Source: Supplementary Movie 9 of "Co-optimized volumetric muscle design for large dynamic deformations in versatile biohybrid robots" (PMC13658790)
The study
The authors use computer simulation to design centimetre-scale actuators, then build them as two bonded layers: a 3D-printed, microgrooved hydrogel scaffold (GelMA/PEGDA, standard size 15 × 3.5 × 1 mm) and a layer of engineered skeletal muscle grown on it from mouse C2C12 myoblasts in GelMA and Matrigel, differentiated over about two weeks. They film how the actuators behave under electrical stimulation.

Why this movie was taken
It records single-unit actuators, for comparison with two units glued together by their scaffold layers (another movie). Two separate actuators are in view in a dish. The image is greyscale with no fluorescent marker. Electric field pacing is 3 V/cm; the printed label gives the pacing frequency, 2 Hz at the start of the file and 3 Hz at the end. Scale bar 5 mm. No clock is printed, and frame interval and playback speed are not stated. The small bright dots in the dish are not identified in the paper.

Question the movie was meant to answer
How does each single actuator move, if at all, when paced at 2 Hz and at 3 Hz, and does its movement differ between the two frequencies?

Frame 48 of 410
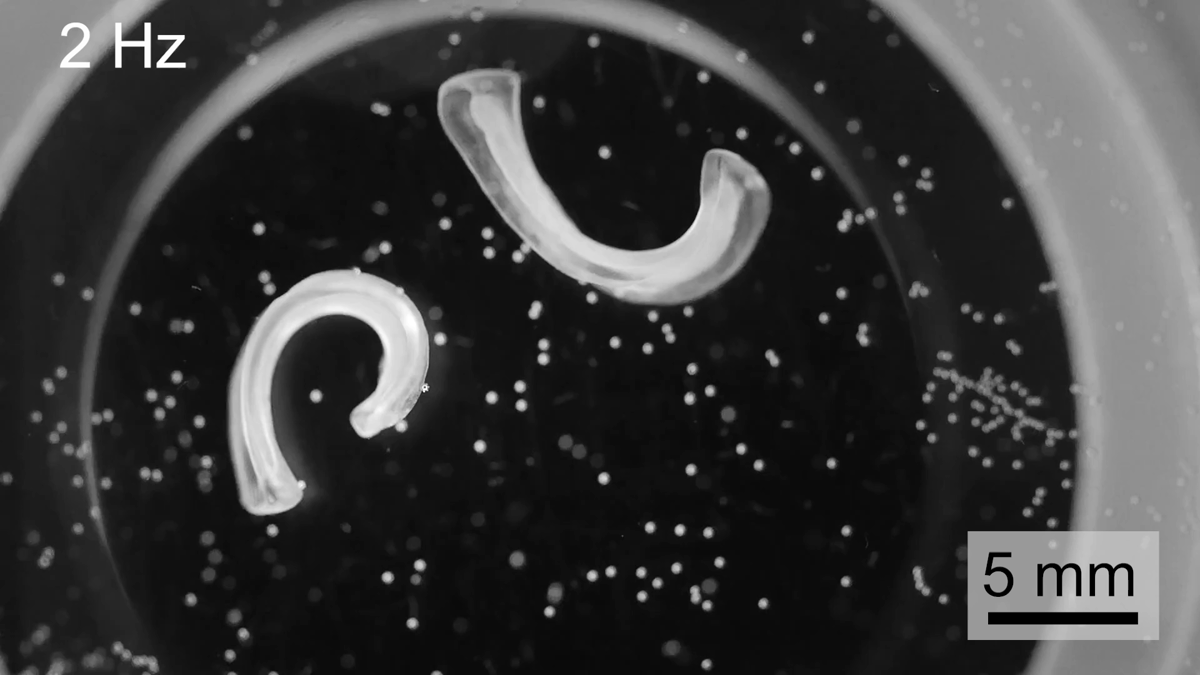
Each actuator is a strip of living skeletal muscle bonded to a passive hydrogel beam. C2C12 myoblasts fuse into multinucleate myotubes, which the scaffold's microgrooves are presumably meant to align along the strip. In such muscle, each field pulse depolarises the myotube membranes, the sarcoplasmic reticulum releases calcium, and the sarcomeres shorten. Because the scaffold resists shortening, a twitch should bend the strip toward its muscle side, and the stretched or compressed gel should spring it back as calcium is pumped away.

Both actuators are already strongly bent: one is a near-closed hook, the other an open, lopsided U. In the U, a dense band, probably compacted muscle, lies along the concave side with clearer, scaffold-like gel outside it. This fits a resting curl set by cells compacting their matrix and by passive muscle tension, although one frame cannot separate that from a twitch in progress. Curvature is uneven along each strip, tighter toward one end, so the two ends may sweep unequally and push the fluid asymmetrically.

Pacing is labelled 2 Hz. The test is whether twitches flex or displace each body, and whether 3 Hz, with less time to relax between pulses, changes that.

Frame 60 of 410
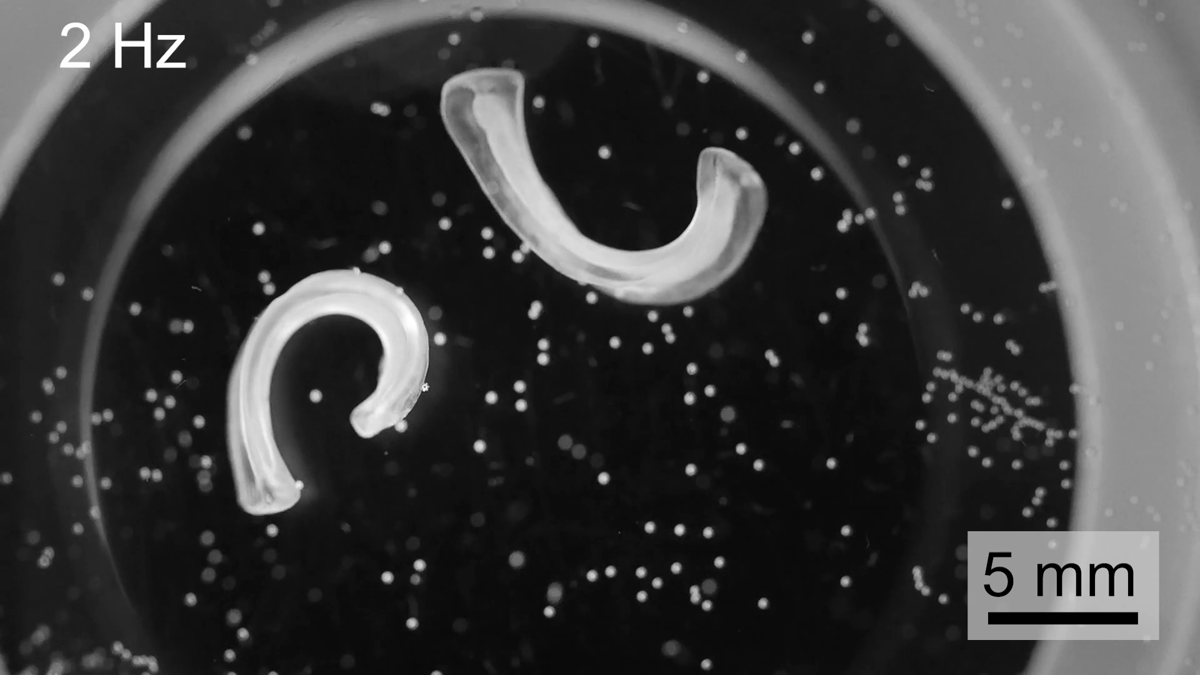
The muscle in both actuators relaxes and then twitches again, so each strip opens and re-curls. Frame 48 catches the hook at full flexion, while the U is already part-way open. The U is back at its resting curl by about frame 52, the hook's ends only by frames 54 to 55, so the hook stays flexed longer. Both bodies start closing together around frame 58 and are near full flexion by frame 60. Quick flexion and slower recoil fit rapid calcium release and sarcomere shortening, then calcium re-uptake and gel springback. Because two separate bodies start together, a shared field pulse is the likely trigger rather than spontaneous beating.

The deep curl persists when the muscle relaxes, so most of it is resting shape. The hook's tighter tip swings about 0.4 mm, its longer limb and the ends of the U about 0.3 mm. Neither body shows clear net travel against the stationary dots: the opening stroke largely undoes the closing one over this cycle.

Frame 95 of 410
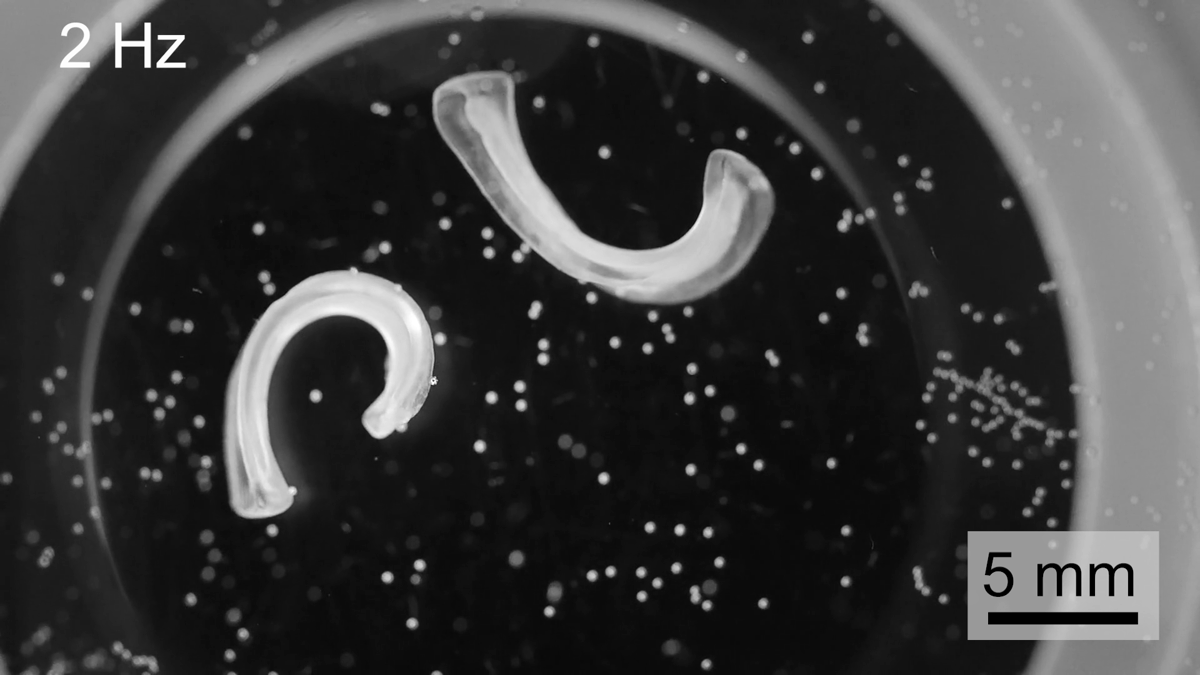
The muscle now twitches once every 12 to 13 frames, as expected if each 2 Hz pulse triggers one contraction, though no clock confirms this. The hook's twitches are not all alike. In the one starting near frame 71 the limb swings about 0.33 mm and is half reopened only near frame 77; in those starting near frames 58 and 83 it swings about 0.29 mm and gets there one to two frames sooner after onset. The U shows no such difference, so frame sampling cannot explain it. The hook's muscle is probably active for longer on the middle pulse, through longer calcium release or a second action potential in some myotubes.

After each twitch both strips still rest. The hook stays flexed to about frame 87, its tip reopens mostly by frame 89 and its limb by frame 91, and it barely moves until frame 95, so twitches do not sum. At rest, the ends of each strip sit roughly half a millimetre farther apart than when flexed, while the middle of each arch hardly moves. No net travel is visible over these cycles. At 3 Hz, the shorter interval would probably consume most of this rest.

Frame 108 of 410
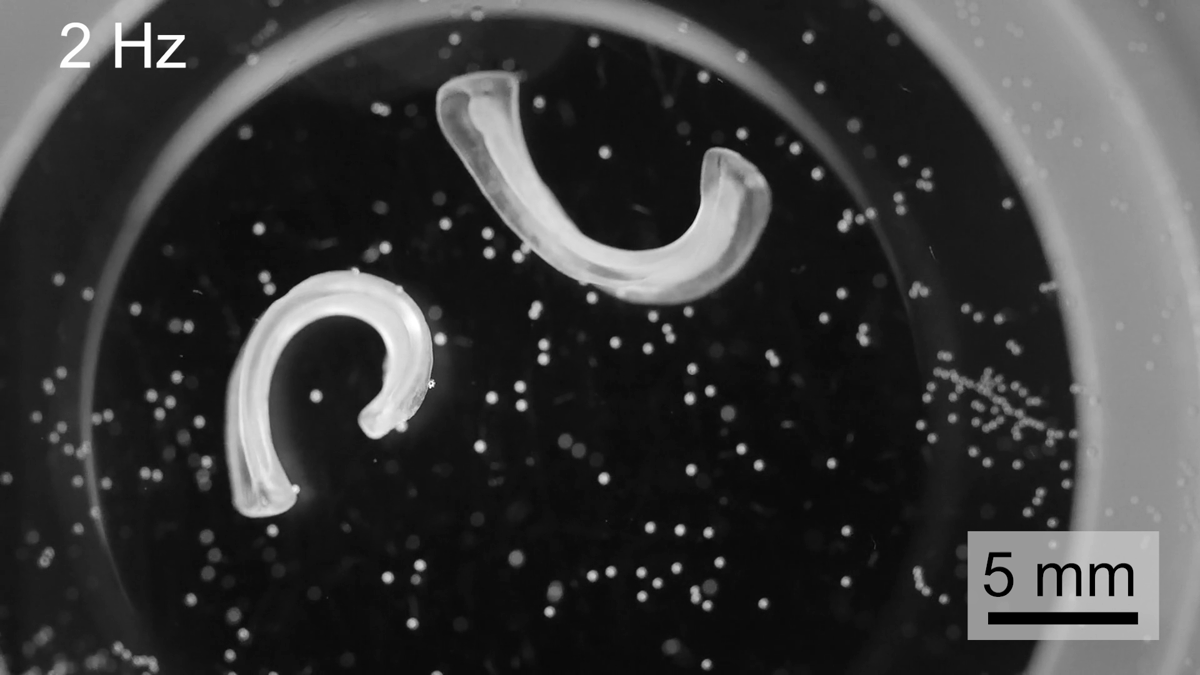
The muscle completes another full twitch and starts the next, again about 12 frames later, which supports one contraction per 2 Hz pulse. Both actuators flex between frames 95 and 97. The shared onset fits near-simultaneous depolarisation and calcium release throughout each strip.

Recoil is less uniform than onset. The U has almost reopened by frame 101, while the hook is only partly open and reaches its resting shape around frames 104 to 105. The hook's tight tip is already returning at frame 101, when the longer limb is still near full flexion. This is again a long twitch, like the one near frame 71 and unlike the shorter one near frame 83, so the hook appears to alternate. The limb outlasts the tip more in the long twitches. Fluid drag and gel stiffness are the same on every pulse, so drag alone cannot explain that; the limb's muscle probably stays contracted longer.

By frames 104 to 106 the hook matches its frame 95 shape and place against the dots, so even this out-of-step stroke gives no visible net travel. At frame 108 both strips are partly flexed in the next twitch.

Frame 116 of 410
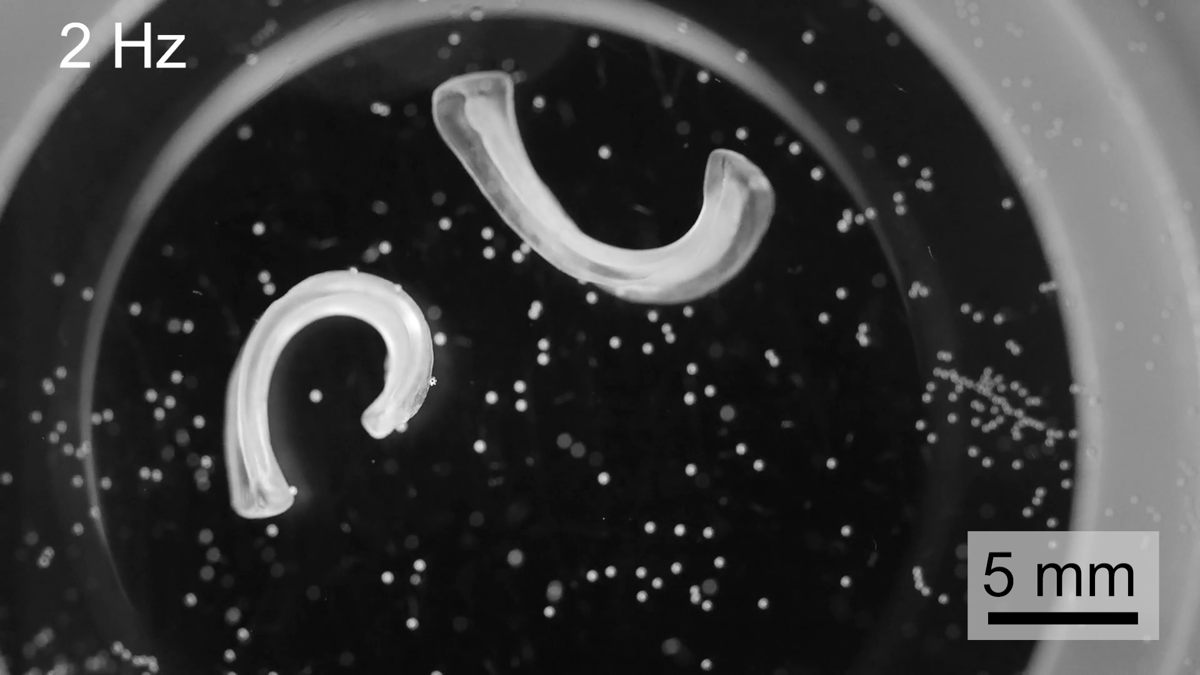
The hook's muscle gives a shorter twitch this time, so long and short contractions continue to alternate. The U and the hook's tight tip are close to full flexion by frame 109, the limb by about frame 111, and at frame 112 the tip and the U are opening with the limb only just behind. The limb now reopens less than half a frame after the tip, against more than a frame in the previous twitch, and its swing is smaller, about 0.28 mm. Both bodies are back near resting shape by frames 115 to 116. The U's twitches stay alike, so the shared pulse alone does not explain the alternation; the hook's own excitation or calcium release probably differs from pulse to pulse.

If about 12 frames span half a second, flexion takes roughly 0.1 s and recoil perhaps 0.2 s, plausible for calcium release and re-uptake in engineered muscle and leaving time to rest before the next pulse.

The hook's tip swings about 0.4 mm, but the arches hold their place against the dots: again flexion without visible net travel.

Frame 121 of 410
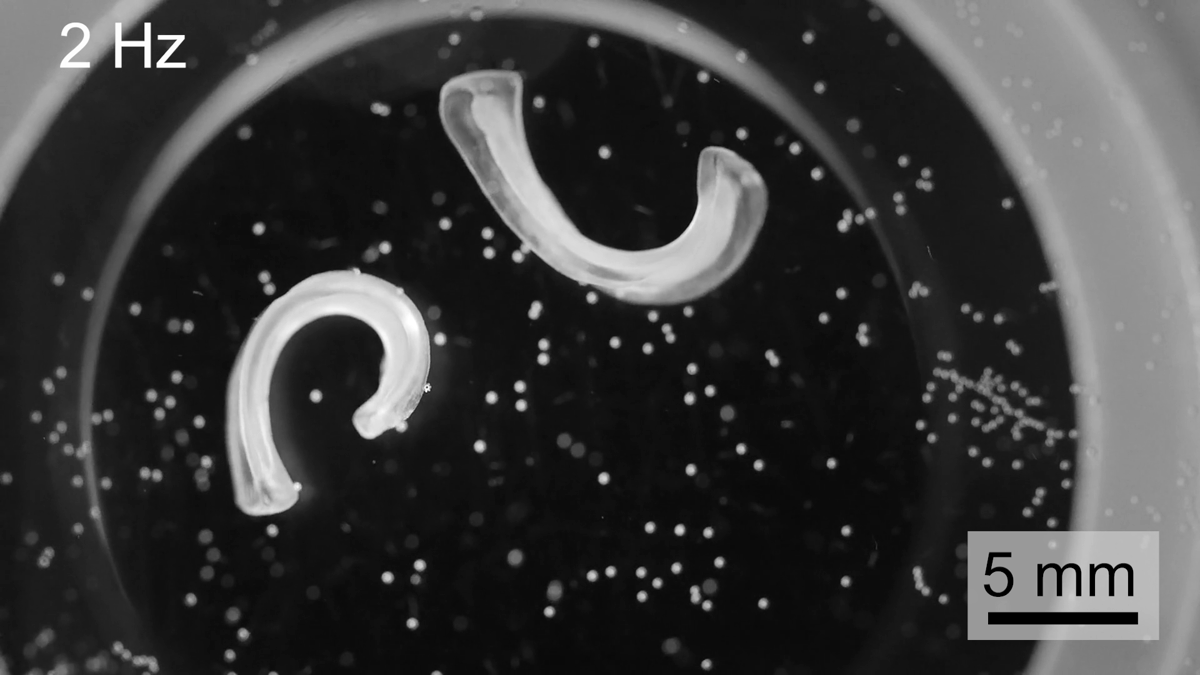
The muscle rests, then fires its next twitch, and the start is very abrupt. From frames 116 to 120 neither strip moves perceptibly, which strengthens the case for full relaxation between 2 Hz pulses: any residual shortening or gel recoil should appear as drift. By frame 121 both bodies have flexed together, about 12 to 13 frames after the previous onset.

Within that single frame step, the ends of both the U and the hook close by roughly half a millimetre, much of the excursion seen before. If 12 to 13 frames span half a second, this takes about 40 ms or less, so my earlier 0.1 s describes the whole flexion, including the limb's late creep, not this fast first stroke. Such speed probably reflects myotubes along the whole strip being activated nearly at once. The hook's longer limb starts with its tip, so its lag concerns completion and recoil rather than a late trigger. Both arches stay in place against the dots.

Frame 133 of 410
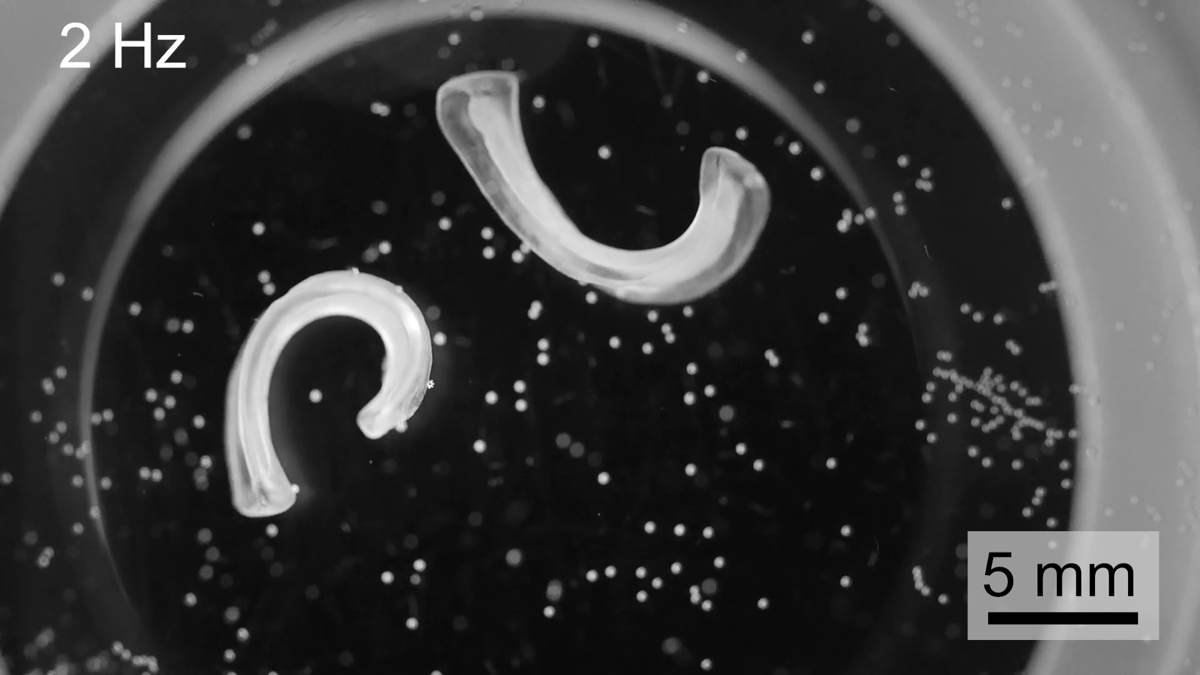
The hook's muscle completes a long twitch, relaxes and begins the next. From frame 121 the tip keeps closing until about frame 123 and is returning at frame 125, with the U almost fully open, while the longer limb is still at peak flexion. The tip is back near rest by about frame 128 and the limb by about frame 130; both hold nearly still to frame 132. The limb again trails the tip by more than a frame, as in the long twitches near frames 71 and 95 and unlike the short ones between them. The lag is therefore not a fixed property of the strip, as drag or stiffness alone would make it, but grows when the limb's muscle stays contracted longer.

At frame 133 both strips are flexing again, but less far than at frame 121. The simplest explanation is a period slightly longer than 12 frames, so this frame catches an earlier part of the stroke.

The hook's ends approach by about 0.7 mm in total at the peak of this long twitch. The arches again regain their place against the dots, so the bending still produces no visible net travel at 2 Hz.

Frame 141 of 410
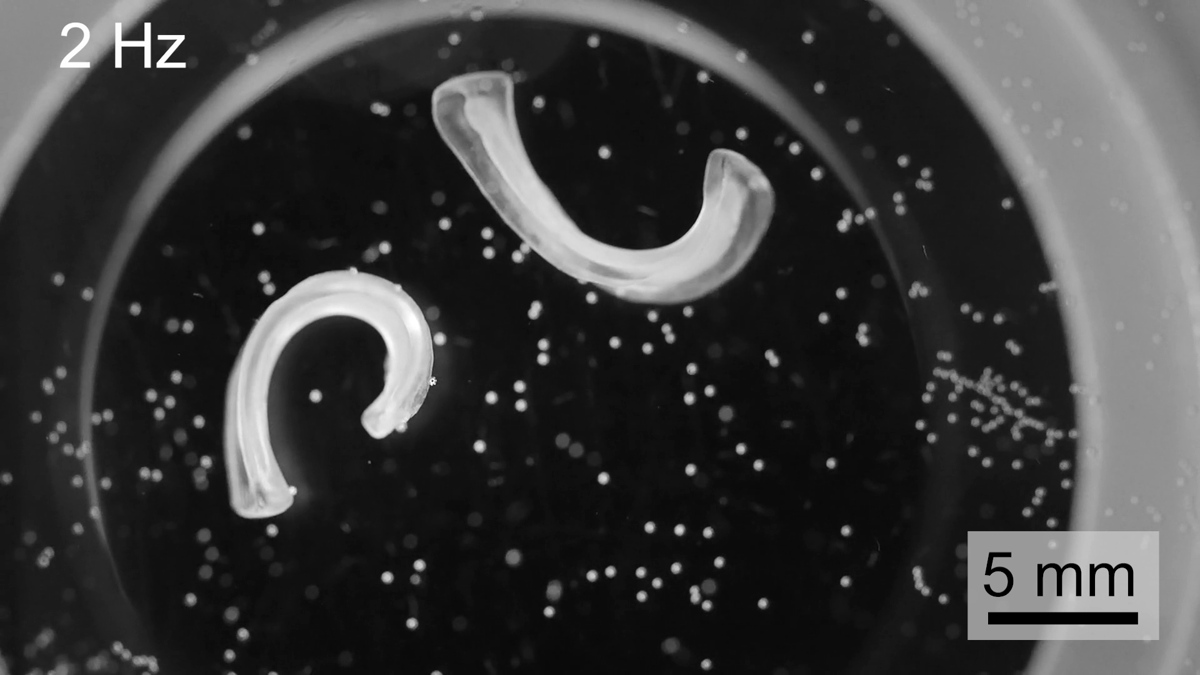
The hook's muscle gives another short twitch and relaxes to its usual resting curl. At frame 133 the tip had made only about 40% of its swing; by frame 134 it is almost fully flexed, so frame 133 caught the early stroke. The tip is at peak flexion around frames 135 to 136 and is returning by 137, with the longer limb close behind. The U recoils first, mostly open by 137 to 138. By 140 to 141 both strips are close to rest.

At their peak the hook's ends have closed by roughly 0.6 mm, slightly less than in the long twitch before, and they reopen one to two frames sooner after onset. The contraction is thus a little weaker and clearly briefer, while the U repeats itself closely. The hook's muscle probably has not fully recovered from the previous long twitch half a second earlier, although no calcium or voltage signal here tests that.

Both arches hold their place against the dots, so each actuator bends in place without visible net travel.

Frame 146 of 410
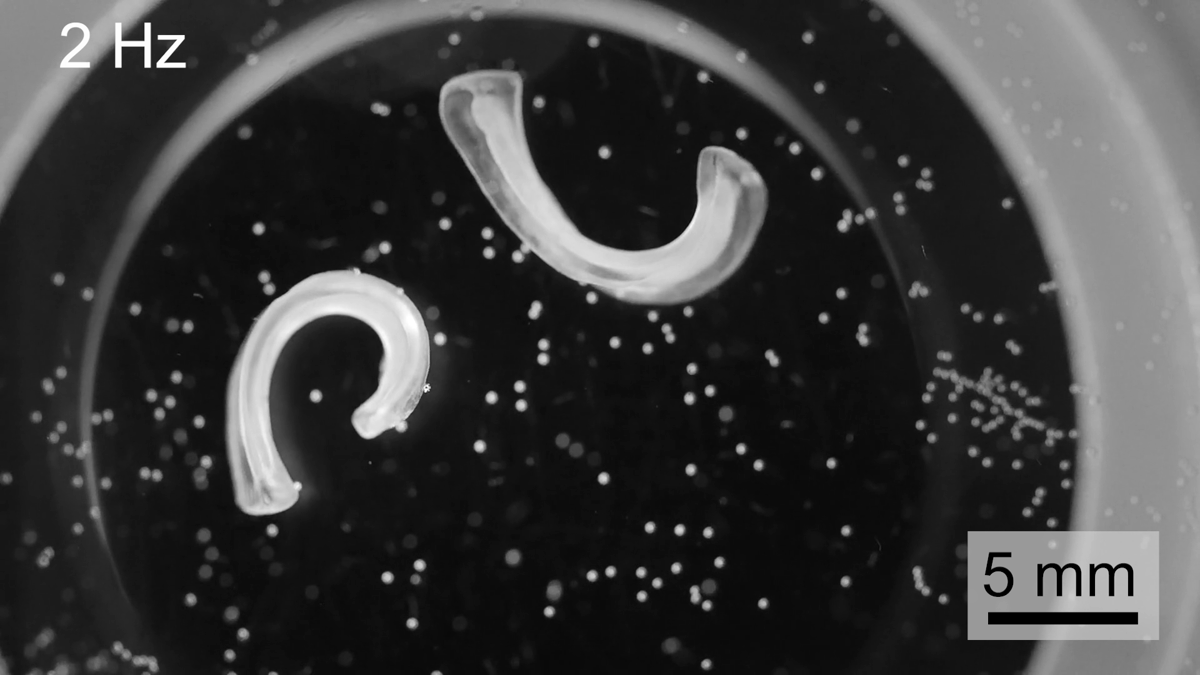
The muscle rests fully and then fires its next twitch, locked to a very regular rhythm. Neither strip moves perceptibly from frames 141 to 145, so almost no shortening or gel recoil is left over from the last pulse. By frame 146 both have flexed together: the U's ends each swing inward by about a quarter of a millimetre, and the hook's tip and longer limb start in the same step.

This onset comes 25 frames after the matching one at frame 121, with the partly flexed frame 133 between them. The period is therefore close to 12.5 frames, which would be exactly 2 Hz if the file plays in real time at 25 frames per second. Such regularity favours pacing over spontaneous beating. Half-frame sampling accounts for the small flexion in frame 133 itself, but not for the hook's shorter twitch that followed, because the U is sampled at the same instants and does not alternate.

The arches keep their place against the dots, again with no visible net travel.

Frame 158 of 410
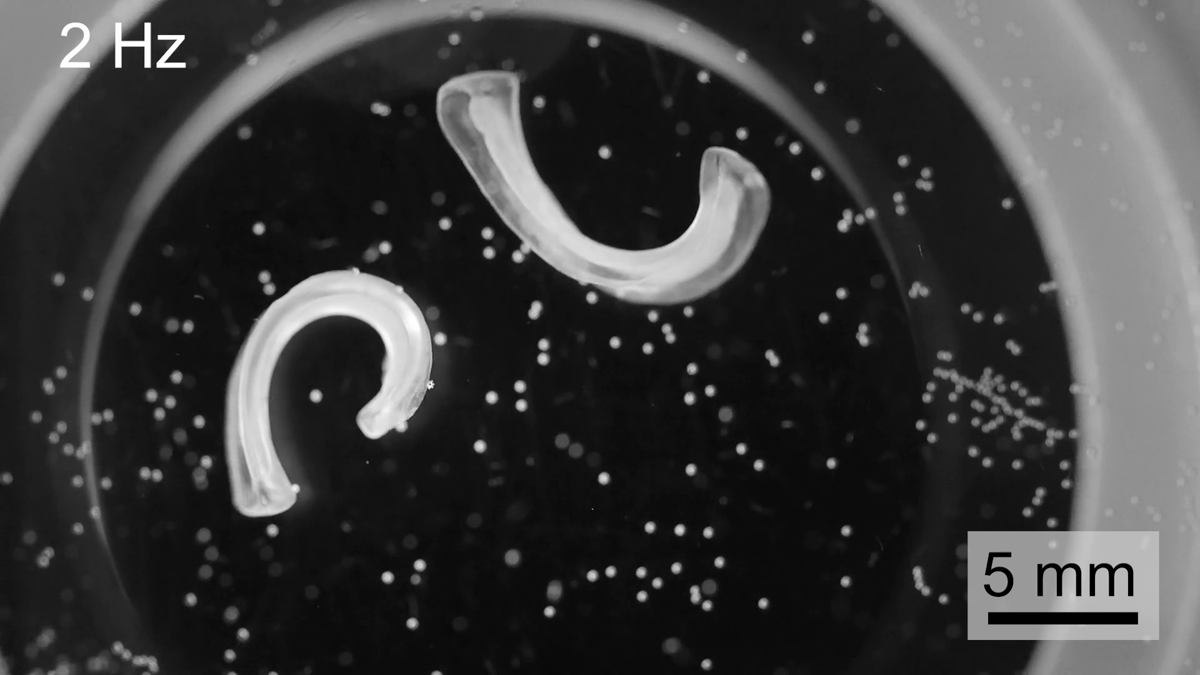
The hook's muscle completes another long twitch, recoils and starts the next on schedule. The tip flexes furthest around frame 148, by about 0.46 mm, the largest swing so far, and is returning at frame 150, when the U has almost reopened but the longer limb is still at its innermost point. The tip is near rest by frames 152 to 153, while the limb drifts outward until about frames 154 to 156. The limb reverses roughly a frame and a half after the tip, the longest lag yet and again in a long twitch, which points to prolonged contraction in the limb more than to passive drag.

At frame 158 both strips are caught partway through flexion, as the 12.5-frame period predicts. No twitch has been skipped, so both strips' myotubes recover enough to answer every 2 Hz pulse. The continuing alternation suggests that the hook's muscle does not recover to the same state each time. In heart muscle, alternating long and short action potentials go with alternating large and small calcium transients (PMC8539281); whether the hook works this way is a guess. The arches still hold their place against the dots.

